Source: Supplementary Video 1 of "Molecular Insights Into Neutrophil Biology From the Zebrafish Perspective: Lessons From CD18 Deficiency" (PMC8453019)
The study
The authors use CRISPR/Cas9 to make zebrafish lacking CD18 (gene itgb2), the shared β subunit of the β2 integrins, and examine neutrophil number, distribution and trafficking in the larvae, with and without sterile wounding.

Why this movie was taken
It records random neutrophil migration in uninjured, anaesthetised, agarose-mounted larvae at 5 days post fertilization, imaged in the head region. Left panel: CD18 WT. Right panel: CD18 KO1 (2 bp frameshift deletion in itgb2 giving an early stop codon). Both carry fli1:gfp (endothelial cells, green) and lyz:dsRed (neutrophils, red). Each frame is a maximum projection of a spinning disc confocal z-stack (10 µm steps, 10x water immersion objective), one per 60 s; the printed clock runs from 00:00 to 15:00 (min:s). The coloured lines with circles are tracks of three representative neutrophils per panel. Scale bar 100 µm. The paper does not explain the white line in each panel.

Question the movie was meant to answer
How do neutrophils move through the tissue of uninjured larvae with and without CD18, and does their movement differ?

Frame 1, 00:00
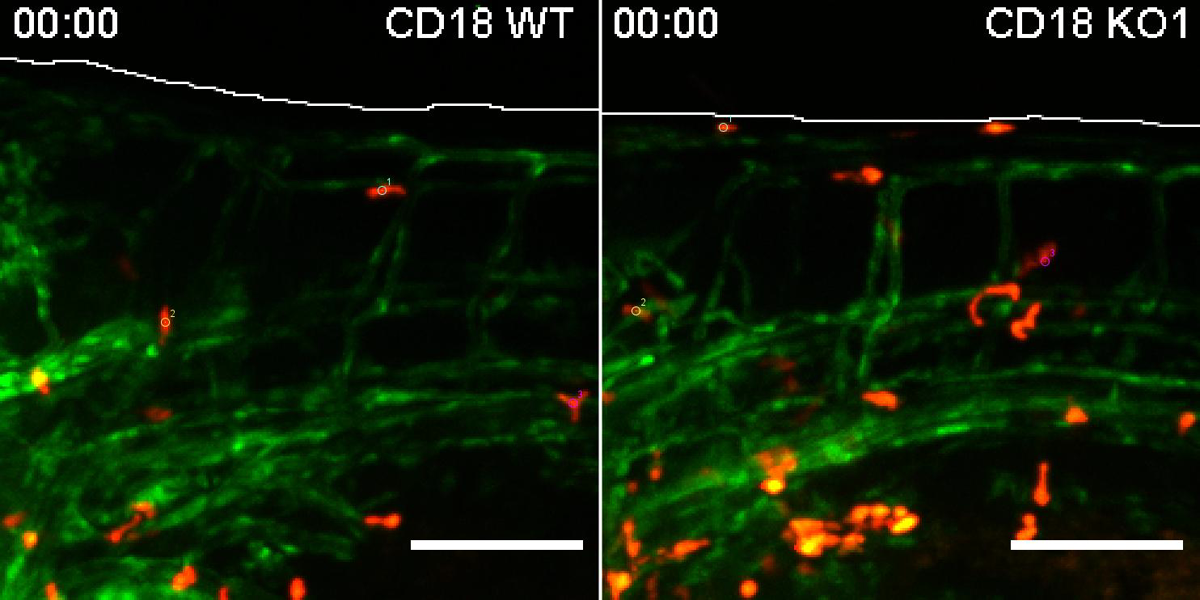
Each panel shows a living larva's blood vessels and the neutrophils patrolling around them. fli1:gfp marks the endothelium: segmental vessels between the muscle blocks join a dorsal longitudinal vessel and, below, a dense vascular plexus. lyz:dsRed marks neutrophils, which crawl by pushing actin-rich protrusions forward and contracting at the rear. CD18 pairs with CD11 α subunits to form β2 integrins, which in mammals hold neutrophils to inflamed endothelium before they exit the blood. Mammalian neutrophils can then move through three-dimensional tissue largely without integrins (PMC9072638). With no wound to direct the cells, the experiment asks whether the same holds for basal wandering in zebrafish.

At time zero the neutrophils of both genotypes already look motile. Wild-type cells 1 and 2 are elongated and cell 3 is branched, while several mutant cells are stretched, one arching round the vessels and another trailing a tail. CD18 is therefore not needed for polarised shapes, although speed and persistence cannot be judged yet. lyz:dsRed signal is more abundant in the mutant, which would fit the leukocytosis of human CD18 deficiency (PMC9869970). One larva per genotype proves little, though, and much of the excess is a ventral cluster partly bright in the fli1:gfp channel too, so it may include autofluorescent material. Many neutrophils, including mutant cells near the dorsal surface, lie away from marked vessels and are probably interstitial; where they overlap vessels, the projection cannot separate inside from outside.

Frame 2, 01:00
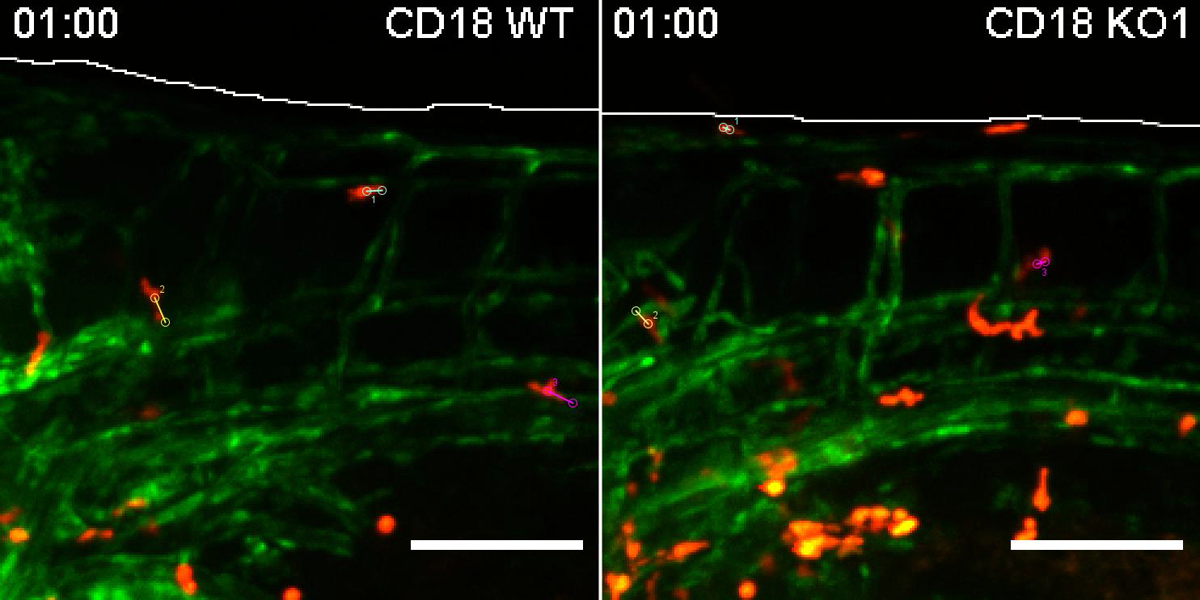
Neutrophils of both genotypes are crawling, so losing CD18 does not abolish basal migration. The wild-type tracks advance roughly 9 to 16 µm in this minute, but that larva's vessels also shift about 3 µm the same way, leaving some 6 to 13 µm of true crawling; the mutant tracks advance about 4 to 11 µm in a nearly steady larva. The ranges overlap, and one step of three cells cannot establish that mutants are slower. The mutant cell arching round the vessels has remodelled most: its upper limb is gone, its leading part now curves below and meets its branched neighbour. This fits actin-driven extension at one end with actomyosin retraction at the other, although in projection the two cells may only overlap. A mutant cell beside the lower vessels has also advanced about 12 µm and grown lobes. Such traction probably uses other adhesions, or squeezing through tissue gaps.

Motility varies within each larva too. A wild-type cell overlapping the bright vascular band toward the head stretches dorsally off it. One ventral wild-type cell has rounded up while another has stretched out, and the mutant ventral cluster and nearby club-shaped cell barely change. Elongation alone therefore does not prove movement, and the ventral cells may be resting.

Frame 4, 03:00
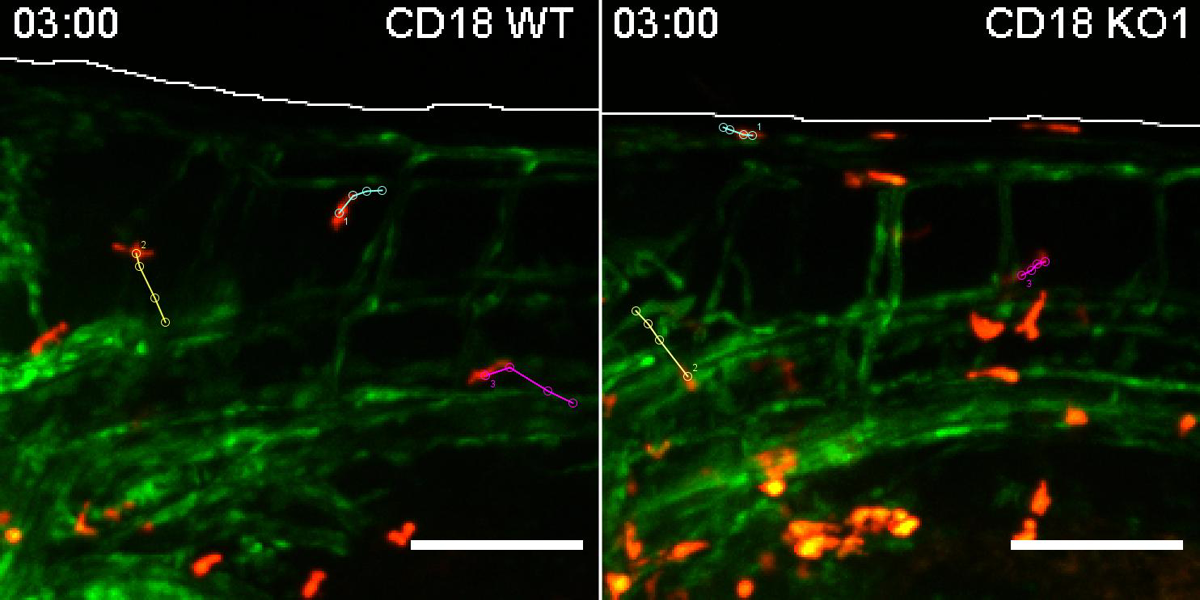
Mutant neutrophils can crawl as fast as wild-type ones, so the slower mutant steps seen earlier do not show a general defect. Mutant cell 2 covers about 27 µm in the last minute, matching the longest step of wild-type cell 3. An untracked mutant cell beside the lower longitudinal vessel advances about 30 then 27 µm per minute, changing from lobed to stretched and then to a broad front with a trailing tail. That pace suits crawling, not transport by blood flow, and the vessel's surroundings probably guide it. Mutant cells 1 and 3 remain slower, at roughly 4 to 9 µm per minute.

Wild-type cells 1 and 3 turn, and cell 2 slows as it branches, perhaps because competing protrusions are probing new directions.

The touching mutant neighbours thin their bridge and then separate, supporting two cells overlapping or in contact. The ventral wild-type cell that had rounded up grows lobes again, so its rounding was a reversible pause, while the mutant ventral cluster stays put.

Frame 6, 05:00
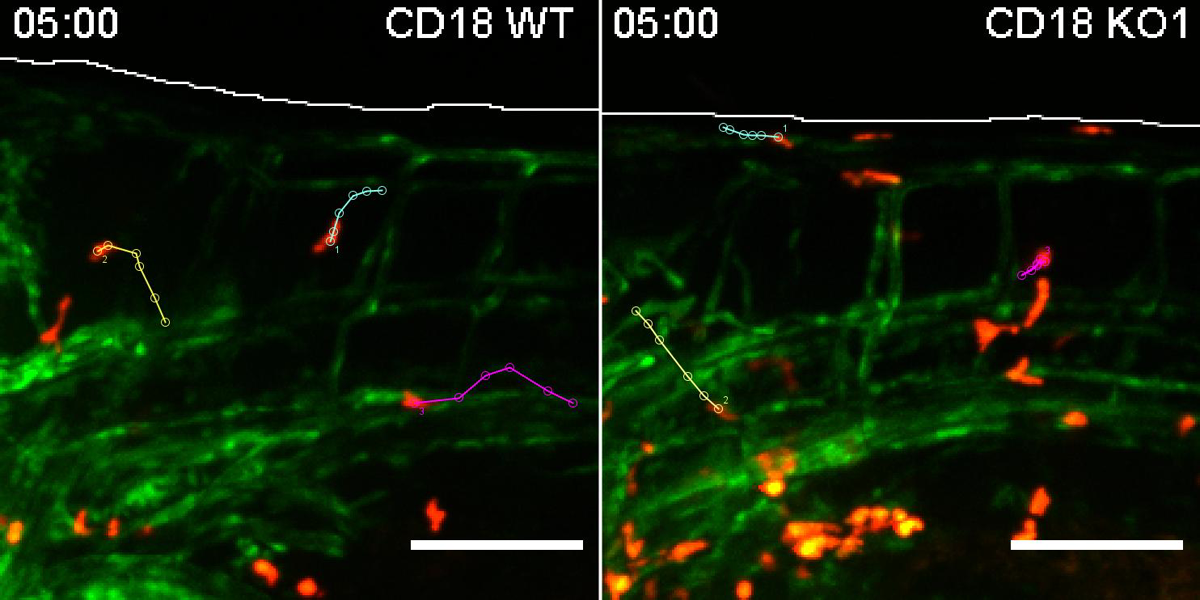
Neutrophils of both genotypes switch between runs, turns and pauses, and mutants can hold a course without CD18. Mutant cell 2 continues almost straight at about 14 then 12 µm per minute, while an untracked mutant glides along the dorsal edge at 8 to 9 µm, probably steered by a tissue boundary. Mutant cell 3 instead doubles back, giving up its ventral arm and moving about 11 then 4 µm toward where it began, so a cell without CD18 can also reverse. Wild-type cell 3 is the fastest tracked cell, covering roughly 20 and 25 µm, and turns to run along a vessel.

Wild-type cell 2 settles its branched pause by moving the way its longer arm pointed, then slows, supporting the idea that one competing protrusion wins. The fast mutant beside the lower vessel drops to about 6 to 8 µm per minute and becomes lobed. The two separated mutant neighbours extend until one's thin arm nearly meets the other, so their contact is transient, if it is real in depth.

Two ventral wild-type cells each travel over 20 µm in these two minutes, so that region permits crawling; the mutant cluster remains in place, for reasons this movie cannot establish.

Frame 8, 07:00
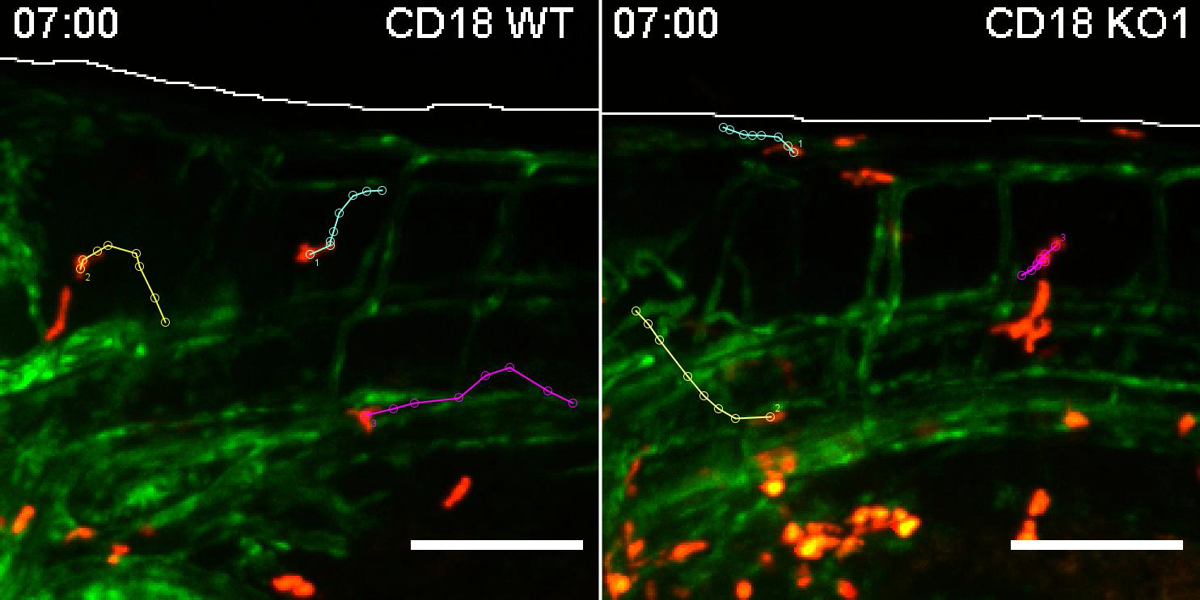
Three mutant neutrophils are converging into one branched group, so cells without CD18 can still move toward and meet each other, if the contact is real in depth. The lobed cell from beside the lower vessel stretches up to the two neighbours, then draws in its rear, shifting about 20 µm, while the triangular cell pours its bulk into its thin arm, leaving its broad end as a narrow tail. Two ventral wild-type cells also come together by 07:00, so meeting is not peculiar to the mutant. Local chemoattractant release or a shared tissue path could explain this; with no wound, neither is established.

The pace keeps switching in both genotypes. Wild-type cell 1 pauses, then turns and covers about 13 µm, and mutant cell 3, having doubled back, runs on past its starting point at about 4 then 8 µm per minute. Mutant cell 2 turns along the lower vessel and accelerates to about 20 µm, outpacing wild-type cell 3 at 13 to 16. A third ventral wild-type cell stretches out and heads dorsally, toward the lower vessels, at about 14 µm. Two untracked mutants move in opposite directions along the dorsal edge, suggesting the boundary guides an axis without setting direction. The ventral mutant cluster stays put.

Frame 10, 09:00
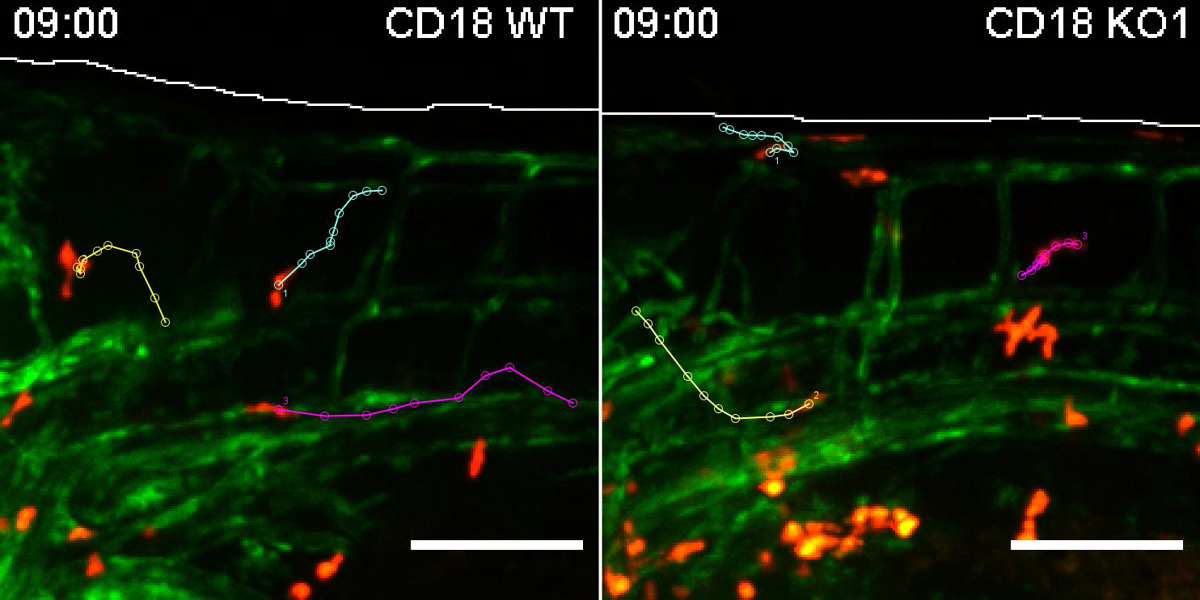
Neutrophils of both genotypes still alternate runs with pauses, and the fastest run is wild-type: cell 3 covers about 25 µm in each minute, thin and nearly straight along the lower vessel, so its earlier slowing was brief. Wild-type cell 1 accelerates from about 6 to 19 µm per minute. Mutant cell 2 slows to 11-13 µm while curving up, cell 3 eases to about 4, and cell 1 reverses, presumably by building a new front at its former rear. Six sampled cells cannot make this a genotype effect.

Wild-type neutrophils also meet: a stretched neighbour climbs to the nearly stationary cell 2, moving its bulk forward and trailing a tail, so such encounters are not specific to CD18 loss, though depth is unresolved. The three mutants remain together, withdrawing their upper arm and growing several short ones, which suggests continued probing without departure. Mutants along the dorsal edge flatten into thin streaks, consistent with confinement there. The ventral mutant cluster remains in place.

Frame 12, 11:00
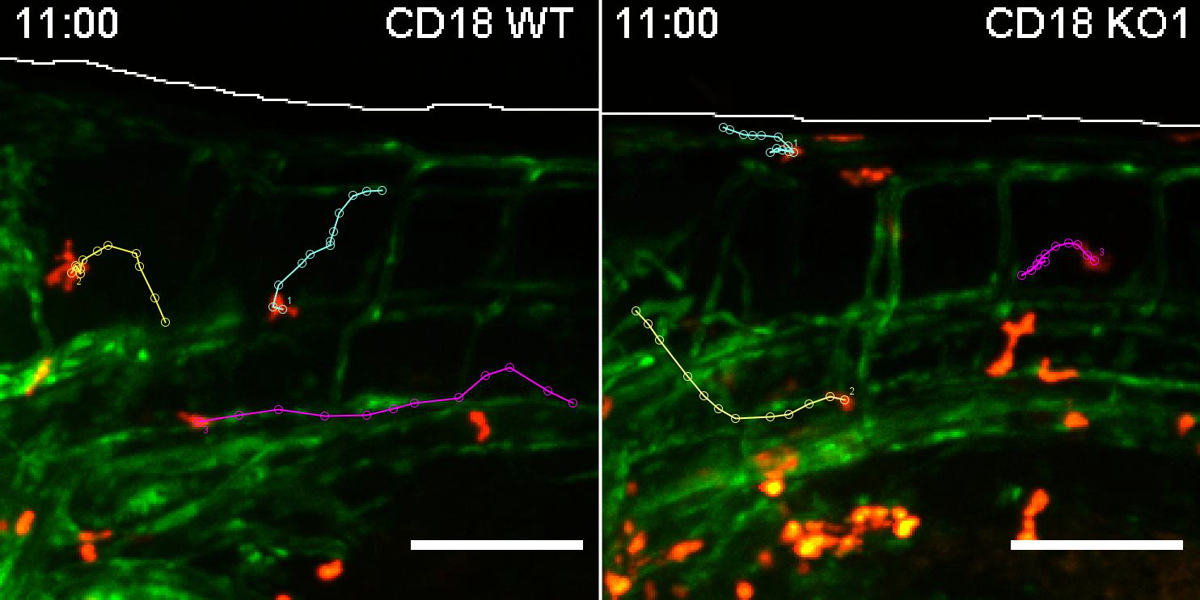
Mutant neutrophils also leave contacts without CD18: one cell of the group of three pulls away, stretches down to the lower vessel and bends into an L with its new arm along it. The vessel's surroundings probably offer a track, though the overlap may be in projection only. The remaining pair shifts bulk downward across a narrow neck, perhaps starting to part.

Wild-type cell 3 continues almost straight at about 24 µm per minute, still the fastest tracked cell, while cell 1 slows from roughly 13 to 6 µm, turning as it grows several arms. Cell 2 and its neighbour also stay put but sprout arms, so pausing cells remain active, presumably with competing actin fronts. The wild-type cell that climbed from the ventral tissue passes across the lowest marked vessel and slows from about 14 to 6 µm, without turning along it. Mutant cells 2 and 3 slow to about 8 and 5 µm. Mutant cell 1 reverses again, retracing its path near the dorsal edge, so losing CD18 does not prevent repolarisation. The ventral mutant cluster stays put.

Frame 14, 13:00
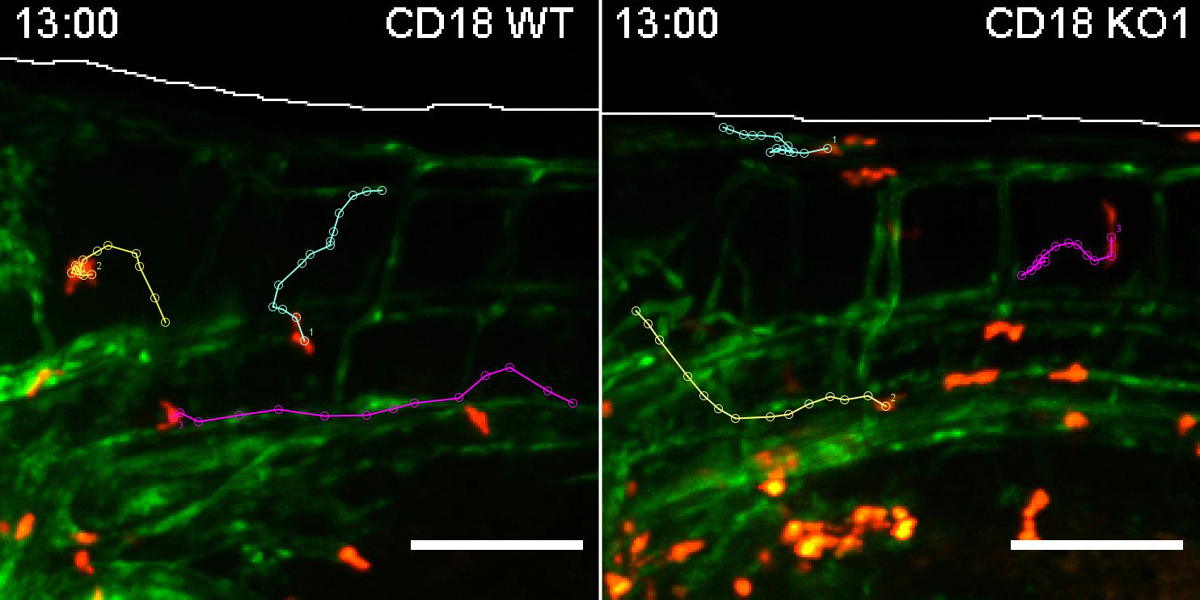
The two remaining mutant neutrophils finish separating, so all three from the former group have parted without CD18. Their narrow neck is gone by 12:00; the lower cell then withdraws its upward arm and lies flat along the lower vessel, moving about 13 µm headward in the last minute. The earlier L-shaped cell pulls in its bent arm and builds a broader front, advancing about 9 µm in the opposite direction to the flat cell along this vessel. As at the dorsal edge, the structure seems to set an axis rather than a direction.

Wild-type cell 3 ends its long run: it covers about 12 µm, then only a few, and becomes broad and angular, presumably as its single front splits. Cell 1 picks a new direction and accelerates from about 9 to 15 µm per minute. Mutant cell 3 turns sharply dorsally at 10-11 µm, stretching into a long streak, perhaps squeezing through a muscle gap. Mutant cell 1 passes its earlier turning point at about 14 µm, and cell 2 holds 12-14. For now mutant cells match or outpace wild-type cells 2 and 3, though not cell 1. Wild-type cell 2 and its neighbour, like the ventral mutant cluster, stay put.

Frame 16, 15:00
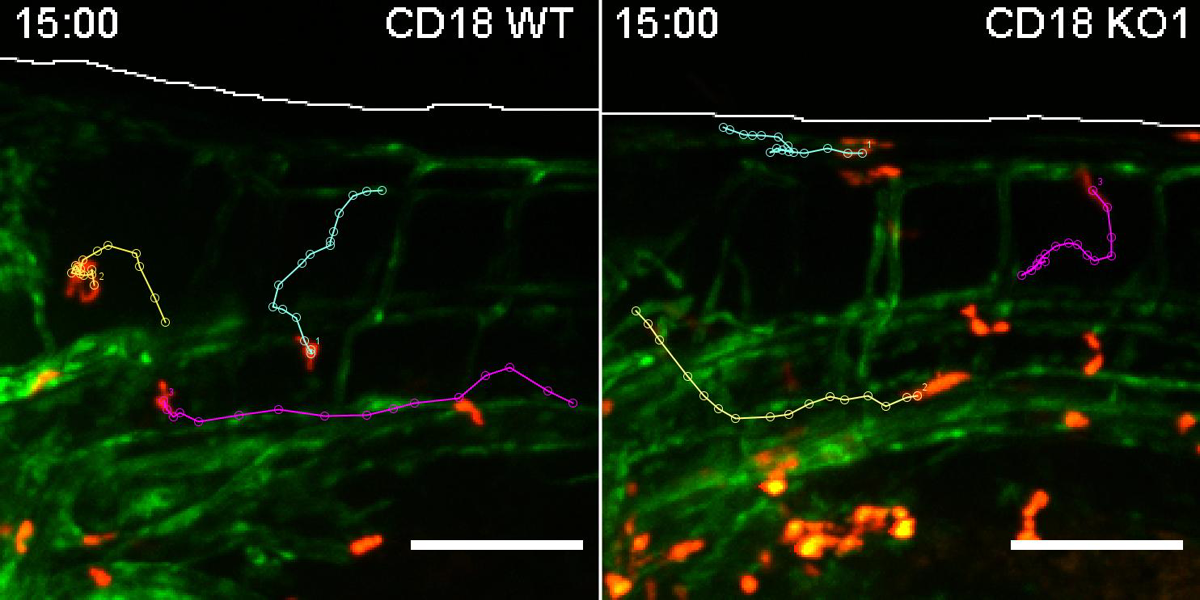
Mutant neutrophils keep steering and meeting without CD18, while the tracked wild-type cells all happen to be slow. Mutant cell 3 extends its dorsal run by about 18 then 13 µm. Cell 1 advances about 12 then 8 µm to overlap the dorsal-edge streaks. Cell 2 slows from about 13 to 7 µm as the flat cell on the lower vessel keeps coming toward it head-on and then shortens; their contact is unproven in projection.

Another mutant on that vessel swings upright and stretches dorsally with a narrow waist, presumably squeezing past a constriction. This weakens my idea that the vessel sets a cell's axis: it is an optional path.

Wild-type cell 1 moves about 7 µm, then stalls, and cell 3 creeps while extending dorsally, probably choosing a new front. Cell 2 and its neighbour remodel in place, as the mutant ventral cluster stays put.

Over 15 minutes both genotypes run, turn and pause, so CD18 is dispensable for basal crawling here; six tracks cannot exclude modest differences in speed or persistence.

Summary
Neutrophils in both uninjured larvae wander by extending, committing to and withdrawing protrusions, presumably driven by actin fronts and contractile rears. At 00:00 both genotypes already have stretched or branched cells around the fli1:gfp vessels. By 03:00 mutant cell 2 covers about 27 µm in a minute, matching the longest wild-type step so far, and an untracked mutant about 30 µm. Wild-type cell 3 makes the longest run, along the lower vessel from about 04:00 to 12:00 at up to 27 µm per minute, then slows and branches. Wild-type cell 2 stops travelling after about 07:00 but keeps sprouting arms beside a neighbour that climbed to it from a vascular band. Mutant cell 1 reverses twice between about 07:00 and 11:00; mutant cell 3 doubles back at about 03:00 and streaks dorsally from 13:00 to 15:00. Three mutant cells gather by 06:00 and all have parted by 12:00. An untracked wild-type cell climbs from ventral tissue across the lowest vessel by about 11:00. The ventral mutant cluster stays put throughout. Cells thus switch between runs, turns and pauses with or without CD18.

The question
The movie answers partly. It clearly shows that neutrophils lacking CD18 can crawl, turn, reverse, pause and part (03:00, 07:00, 11:00, 15:00). Measured from the tracks, average speeds are roughly 8 to 17 µm per minute in wild type and 8 to 13 in the mutant; slow drift of the wild-type larva changes these averages by less than 1 µm. Straightness (net distance over path length) overlaps too: about 0.9, 0.7 and 0.4 in each genotype, with wild-type cell 3 and mutant cell 2 nearly straight, and wild-type cell 2 and mutant cell 3 more local. I see no consistent difference, but three chosen cells in one larva per genotype cannot exclude a modest one. Projection also hides movement in depth and whether cells overlapping vessels are inside them.

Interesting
First, cells repeatedly follow the dorsal edge and lower vessel in either direction, though one mutant leaves the vessel and one wild-type cell crosses the lowest vessel without following it. Tissue boundaries may offer easy paths without dictating direction. I am moderately sure; finer z-stacks with labelled muscle and matrix, and many tracks compared with randomised ones, would test it.

Second, neutrophils in both genotypes form temporary groups (mutant 06:00 to 12:00; two ventral wild-type cells around 07:00 to 08:00), and wild-type cell 2 and its neighbour stay together from about 08:00. This could be local signalling, perhaps through leukotriene B4, which drives neutrophil clustering at wounds in zebrafish larvae (PMC9038224), or chance meeting on shared paths. I am unsure; blocking the LTB4 receptor and counting encounters against chance would help.

Third, the ventral mutant cluster and two rounded cells by the lower vessels barely move in 15 minutes. Parts of the cluster are bright in both channels, unlike most crawling cells, so it may include autofluorescent pigment or gut contents. One rounded cell puts out an arm at about 09:00 and withdraws it, so it is probably a live, retained neutrophil. I am confident they stay put, not why. Larvae lacking lyz:dsRed, a second neutrophil marker and more wild-type siblings would distinguish these.

